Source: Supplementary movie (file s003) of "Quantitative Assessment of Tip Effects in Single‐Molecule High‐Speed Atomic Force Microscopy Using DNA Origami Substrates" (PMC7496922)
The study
The authors use triangular DNA origami carrying biotin to test whether the fast-scanned tip of a high-speed atomic force microscope (HS-AFM) affects streptavidin-biotin binding. Each of the three trapezoids forming a triangle has one single biotin at its centre (monodentate site) and a biotin pair in one corner (bidentate site). No cells are involved.

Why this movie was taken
It is one of a series at different line rates and set point ratios. Origami on mica were incubated with excess streptavidin for at least 1 h, then imaged continuously. Colour is AFM signal, not fluorescence; streptavidin appears as small spots on the triangles. Single panel, about 1 × 1 µm, free amplitude 3.3 nm; scale bar 200 nm. The printed clock runs from 17 to 637 s, about 18 s per frame, which suggests a 30 Hz line rate; the file has no descriptive caption, and the set point ratio (0.7, 0.8 or 0.9) is not certain.

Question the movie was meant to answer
Does streptavidin occupancy of the single-biotin and paired-biotin sites change or stay the same during continuous scanning at this setting?

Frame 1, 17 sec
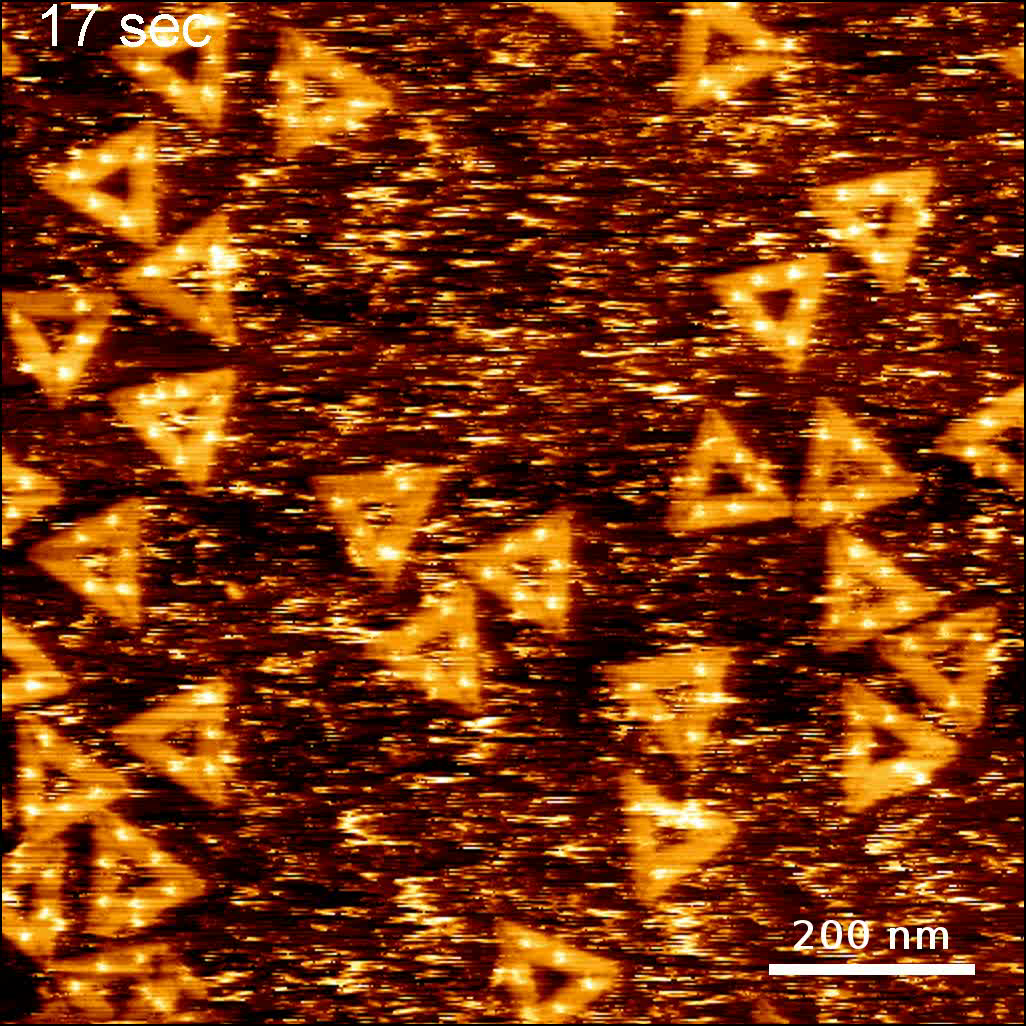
Triangular DNA origami lie flat on mica, probably held by cations bridging DNA phosphates to the negatively charged surface, and display biotin at defined positions to streptavidin. Streptavidin is a tetramer about 5 nm across with four biotin pockets. In solution, its bond to biotin normally lasts hours to days. At the centre of each trapezoid it can hold only one biotin; at the corner pair, one tetramer can engage two, so if one bond breaks the other can keep it in place until the first re-forms. The experiment asks whether repeated tip contacts pull or push streptavidin off, and whether the single-biotin sites lose it first.

After at least an hour with excess protein, occupancy is already high: most triangles carry several compact spots spaced along their arms, and the clearest show about two per trapezoid, as expected if both kinds of site are filled. Some sites look empty or cannot be resolved, and streaks cross a few triangles, so exact counts are unsafe. Between the origami, short streaks along the scan lines probably come from unbound streptavidin moving on mica faster than the tip can trace it, though unstable tip contact could add to them. Such a mobile pool could refill vacated sites. One frame cannot show exchange.

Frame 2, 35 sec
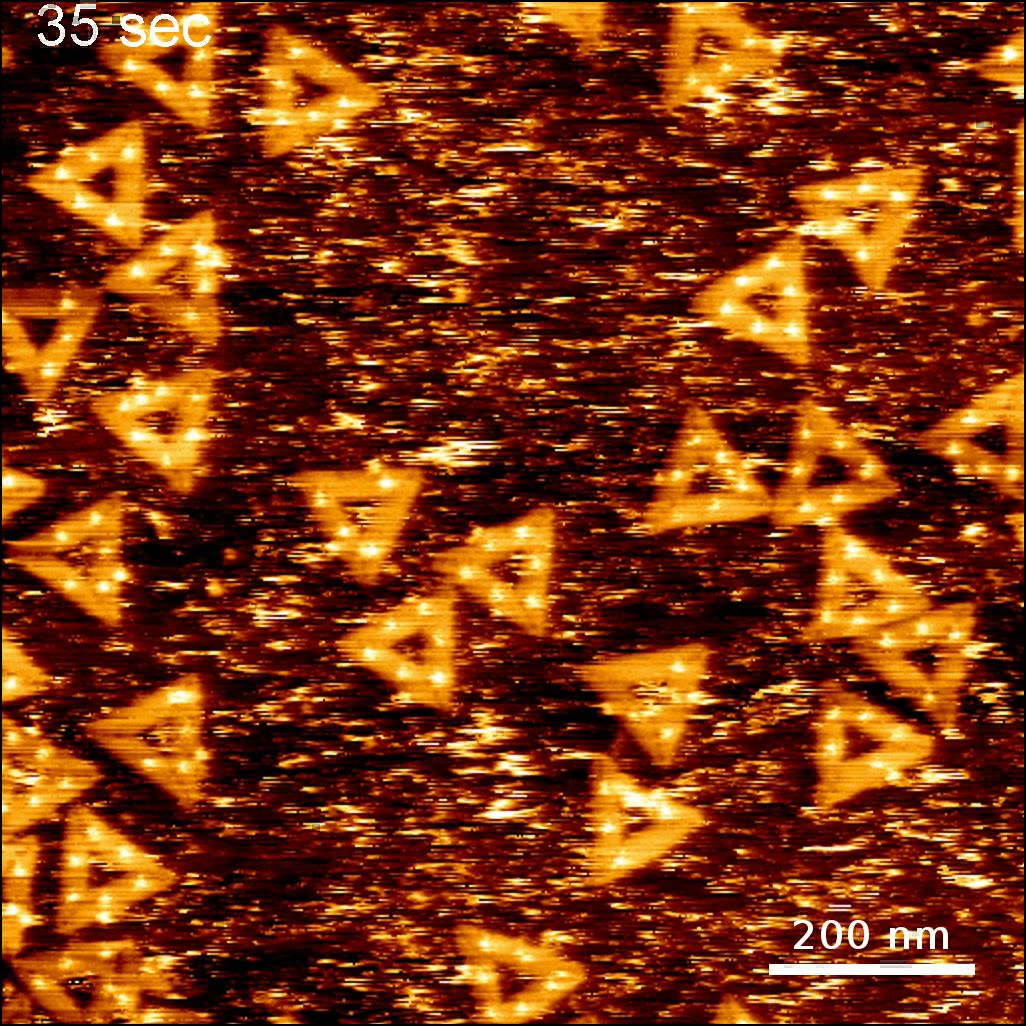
The bound streptavidin largely stays on its origami through one more pass of the tip: most triangles keep spots in the expected arrangement, with no obvious preferential loss from single-biotin sites. One arm near the edge of the field now shows a mid-arm spot that was indistinct before. A tetramer may have rebound there from the mobile pool, but sharper imaging of one already present is just as likely, and a single frame cannot decide.

The clearest change is in the DNA. One origami has pivoted roughly 20° and now touches its neighbour, still carrying several streptavidin spots, so moving the scaffold did not strip its protein. Its threefold symmetry could hide a larger turn. Cation bridges to mica probably break and re-form a few at a time, letting thermal motion or a tip push rotate it; most other triangles shift together, which is mainly sample drift. Streaks persist between the origami, consistent with mobile streptavidin still being available.

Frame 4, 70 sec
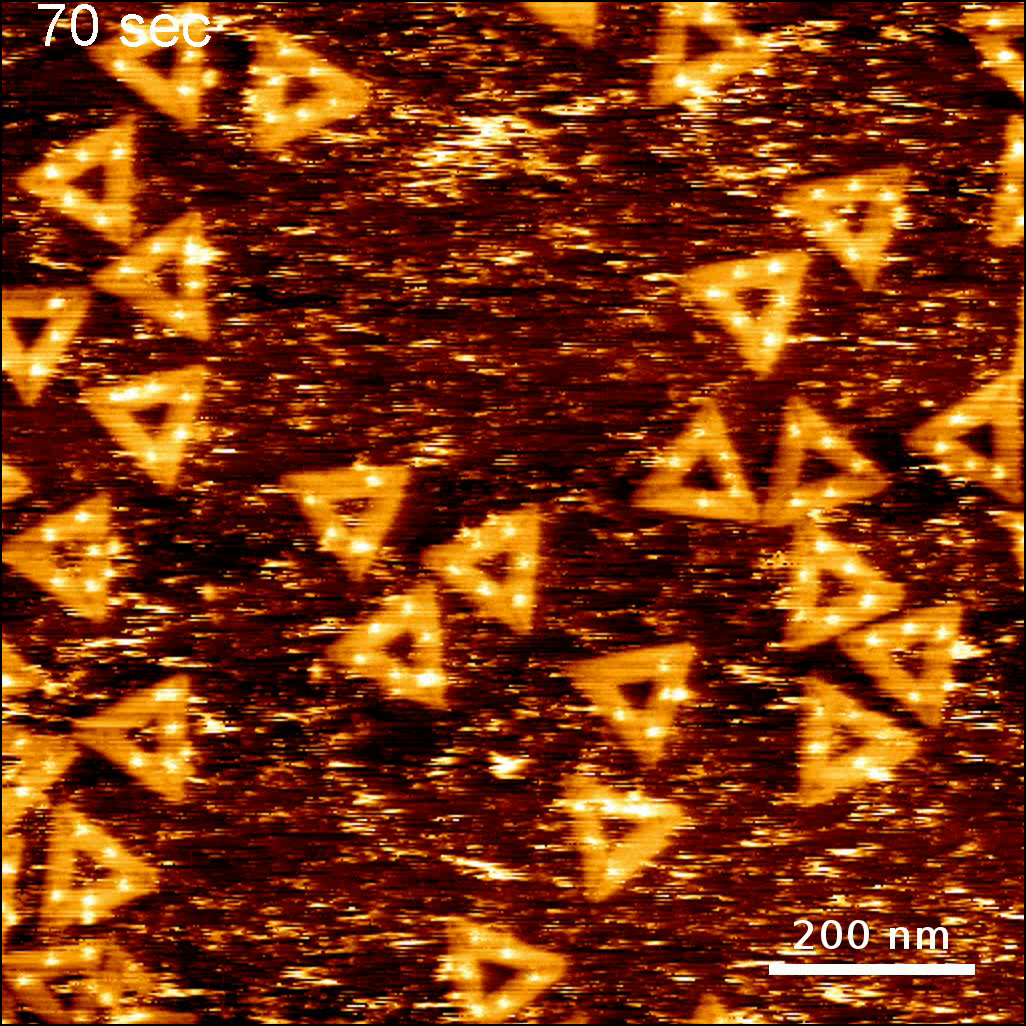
Streptavidin mostly stays bound while the DNA beneath it turns, and turns back. In the upper part of the field, the origami that pivoted at 35 s has swung about 20° in reverse and again lies within a few degrees of its first angle, with about six spots. An origami lower in the field has turned roughly 15° with its bright, smeared arm. In the close pair, the left triangle turned about 20° by 53 s and its shared edge opened. These separate rotations cannot be sample drift. They suggest that the cation bridges to mica yield more readily than streptavidin-biotin, through thermal motion, tip drag or both.

In the isolated origami below the centre, streaks that filled the central hole are gone. The nearby single-biotin site, now bright but smeared, already held a spot at 17 s, so this is not a new arrival from the cavity.

The first likely releases are local. One single-biotin site on the lower-left triangle held a spot at 17 and 35 s and is empty from 53 s, and the paired site on the lower arm of the left triangle in the close pair has faded. Overall occupancy of both site types is nearly unchanged.

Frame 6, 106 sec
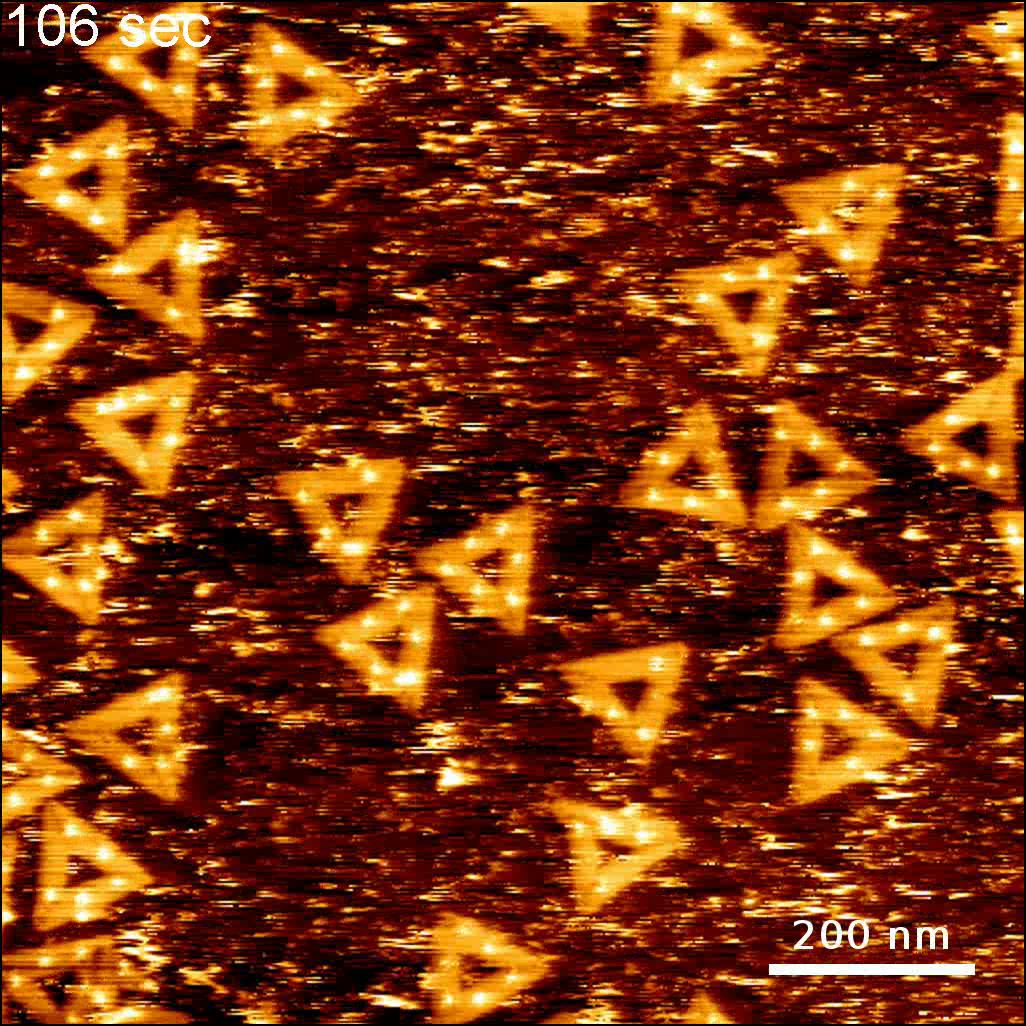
Streptavidin now leaves some sites and fills others within single scans. On the left-side origami with the bright, overloaded corner, the single-biotin site on the upper-left arm was filled from 17 to 70 s and is empty at 88 and 106 s. The paired-site spots beside it persist and the origami has not turned, so release explains this better than poor tracking. A single-biotin site on the isolated origami below the centre also looks empty at 106 s, though one scan is weak evidence.

Refilling is visible too. In the left triangle of the close pair, the paired site on the lower arm held a spot at 17 s, had faded by 70 s, and is bright at 88 and 106 s. A tetramer probably rebound there from the mobile pool, since the mid-arm spot next to it stayed visible throughout.

The upper-right origami shows fewer distinct spots than at 70 s, but streaks now fill its hole, so release and unstable tip contact cannot be separated there.

The scaffolds keep turning: an origami at the left edge held still until 88 s, then swung about 20°. Such abrupt turns suit the loss of several cation bridges at once, from heat or a tip push.

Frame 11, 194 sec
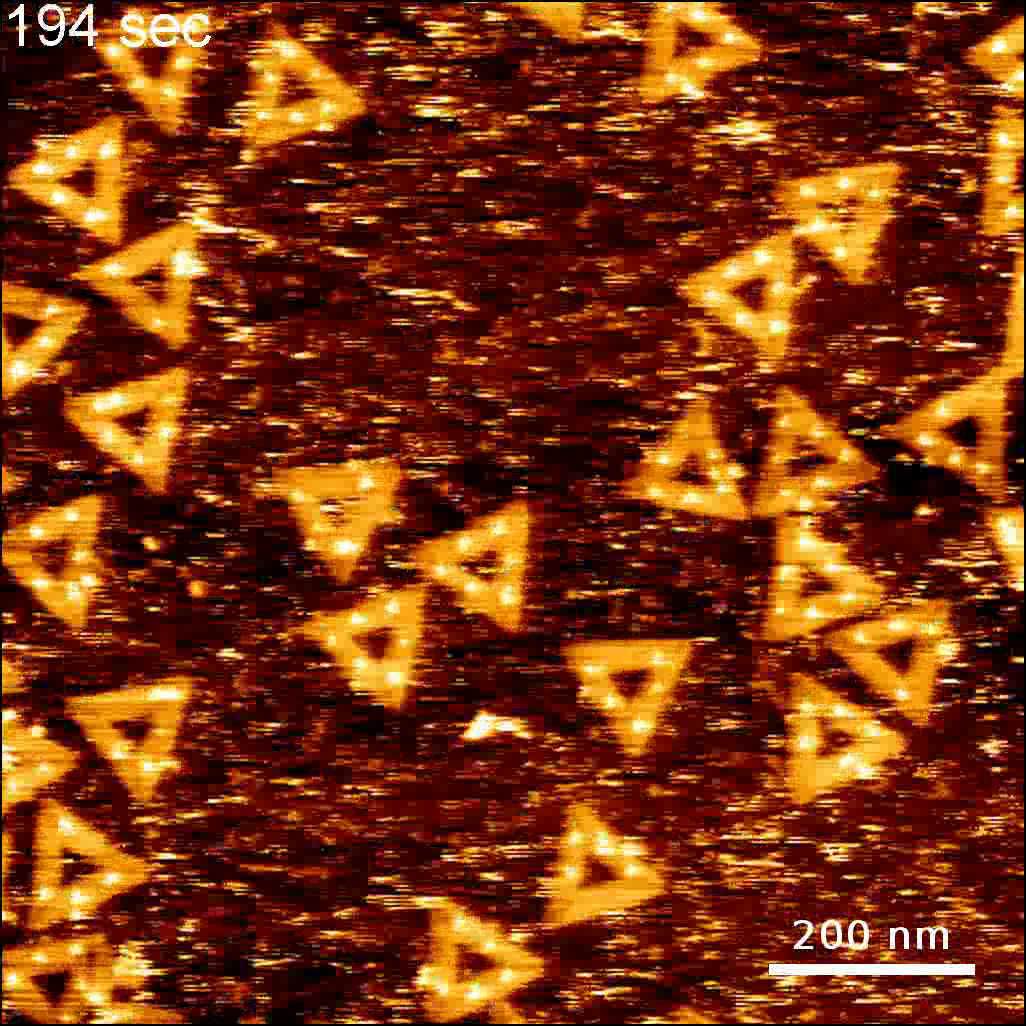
Streptavidin turns over at individual sites during these five scans, and most clear lasting losses are from single-biotin sites. The left-side origami with the overloaded corner, already missing one mid-arm spot, has largely lost a second by 123 s. The triangle just below it loses one at 123 s, and the lower-left triangle one at 159 s; all remain empty or nearly so at 194 s. Neighbouring spots on the same origami keep their height contrast, which argues against a tracking failure.

Other sites refill. On the isolated origami below the centre, a paired site fills at 159 s and the single-biotin site lost at 106 s fills again at 176 s, so mobile protein is probably still available. Paired sites show no net loss so far.

The DNA scaffolds keep turning separately. The origami beside the upper-right triangle turned about 20° by 123 s and has then stayed within a few degrees, one corner against that neighbour. Another near the left side kept its orientation until 176 s, then swung about 15°. This stop-and-turn pattern fits cation bridges that hold for a while and then give way. The triangles that lost spots did not need to turn to do so.

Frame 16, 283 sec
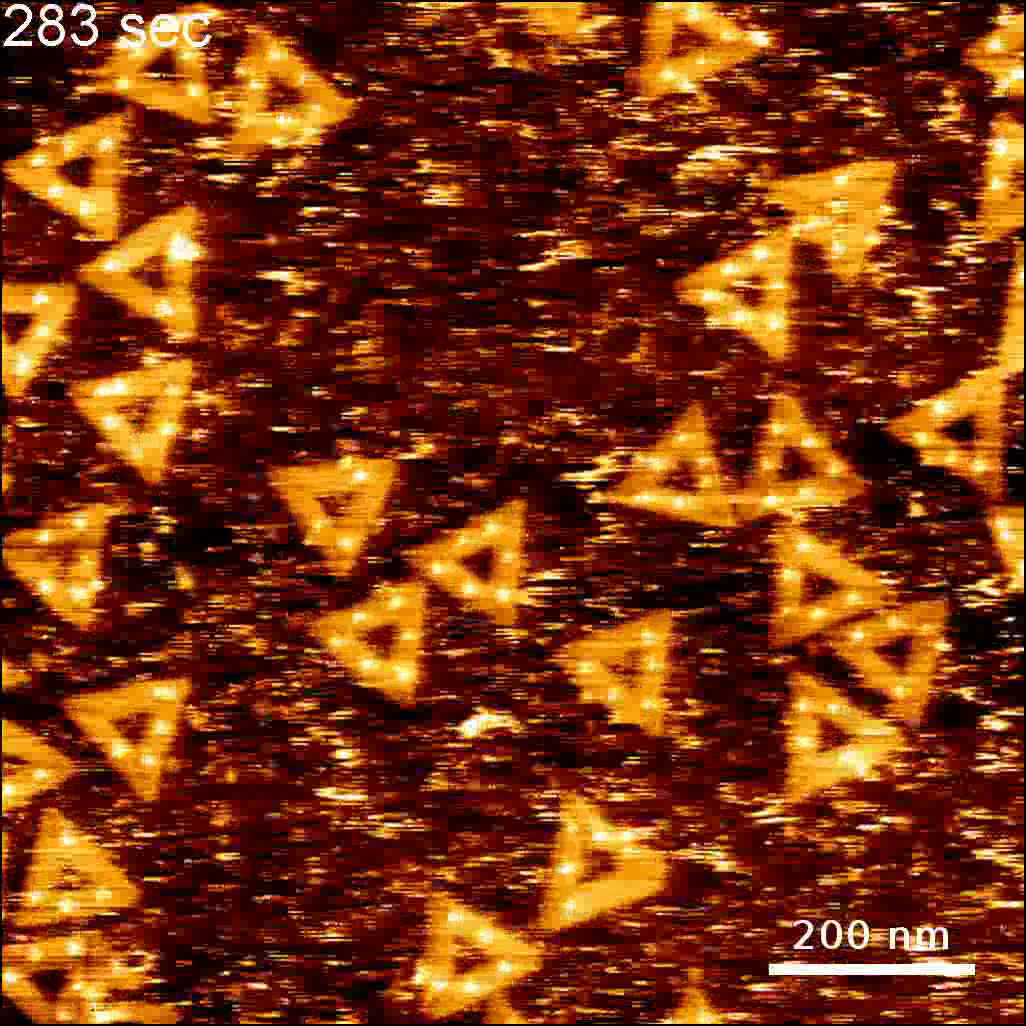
Most streptavidin stays attached over these five scans, but paired sites now lose spots as well as single ones. On the sparsely decorated origami left of centre, a bright corner spot held from 17 to 194 s is gone at 212 s and has not returned. In the right-hand cluster, the triangle directly below the close pair loses a mid-arm spot at 247 s and keeps the others. A paired site on the left triangle of that pair has also faded since 247 s. Two biotins therefore do not guarantee retention, probably because both bonds can open, or because only one was engaged.

Scaffolds keep giving way separately. The isolated origami below the centre held its angle until 212 s, turned 20-30° by 230 s, then stayed near its new angle with its spots. One at the upper left swung clearly in the last scan.

The upper-right origami lost its clear hole by 247 s, and two corner spots became indistinct while others stayed clear. Its touching neighbour stays sharp in many of the same scan lines, so generally poor tracking is unlikely. Protein may be lodged in the cavity, or this scaffold may be loosely held and moving under the tip, so its missing spots are not firm evidence of release.

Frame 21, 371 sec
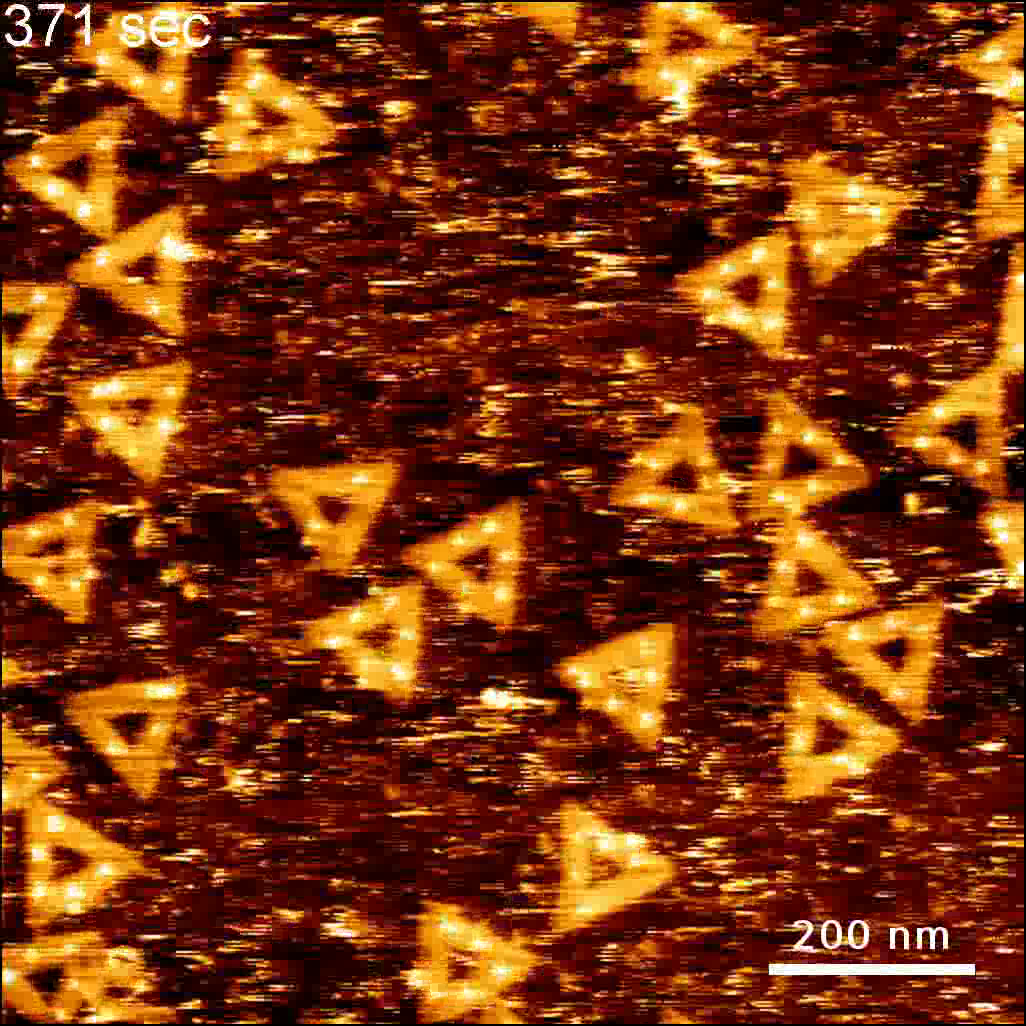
Streptavidin leaves further sites over these five scans, and some releases are sharp. On the triangle near the top of the left side, a mid-arm spot present in every scan to 283 s vanishes at 300 s and stays absent, leaving its four other spots. That origami did not turn. On the left-side triangle with the clear hole lower down, a paired-site spot is gone from 336 s, again without a turn, and on the sparse origami left of centre a second corner spot has faded by then. Release therefore does not require the scaffold to move. Biotin dissociation, tip contact or loss of a biotinylated strand could each cause it.

The lowermost-left triangle shows the reverse: its single-biotin site, empty since about 53 s, carries a spot from 354 s, so an emptied site can still bind after five minutes.

The upper-right origami, whose hole and spots had been blurred, turned about 30° by 336 s, which supports a loosely held scaffold moving under the tip. One of its faded corner spots is visible again at 371 s. The sparse origami swung about 10° at 354 s and was back by 371 s, so some mica contacts yield and re-form within a scan or two.

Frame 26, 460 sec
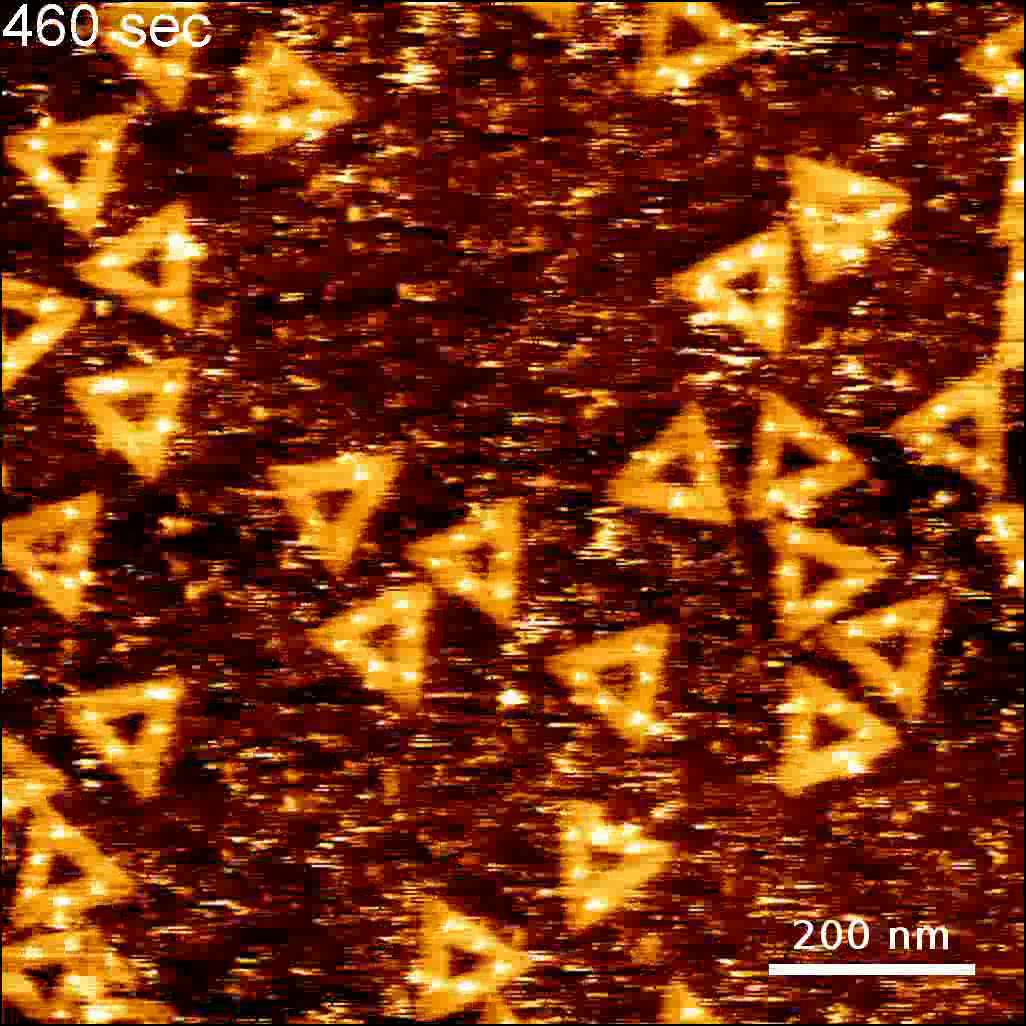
Streptavidin occupancy changes little overall in these five scans, although single sites still switch, and the DNA contacts with mica look reversible in several origami. On the origami beside the upper-right triangle, a single-biotin spot is missing at 389 and 407 s and present again at 424 and 442 s, probably a release followed by rebinding. On the triangle at the left side below the origami with the overloaded corner, a mid-arm spot disappears at 442 s. The sites lost earlier mostly remain empty. The bright corner spot on the sparse triangle left of centre is not new: that paired site has held streptavidin since 17 s.

The scaffolds turn and come back. In the right-hand cluster, the triangle with a clear hole turned about 10° by 389 s and was back by 424 s, still carrying its spots. The origami directly below it switched by up to 20° more than once, and the isolated one below centre swung about 12° at 389 s before returning most of the way. The triangle near the top of the left side tilted about 10-15° by 442 s. Scaffolds probably shift between a few favoured cation-bridged orientations, with heat or tip drag breaking the bridges.

The upper-right triangle's cavity remains filled.

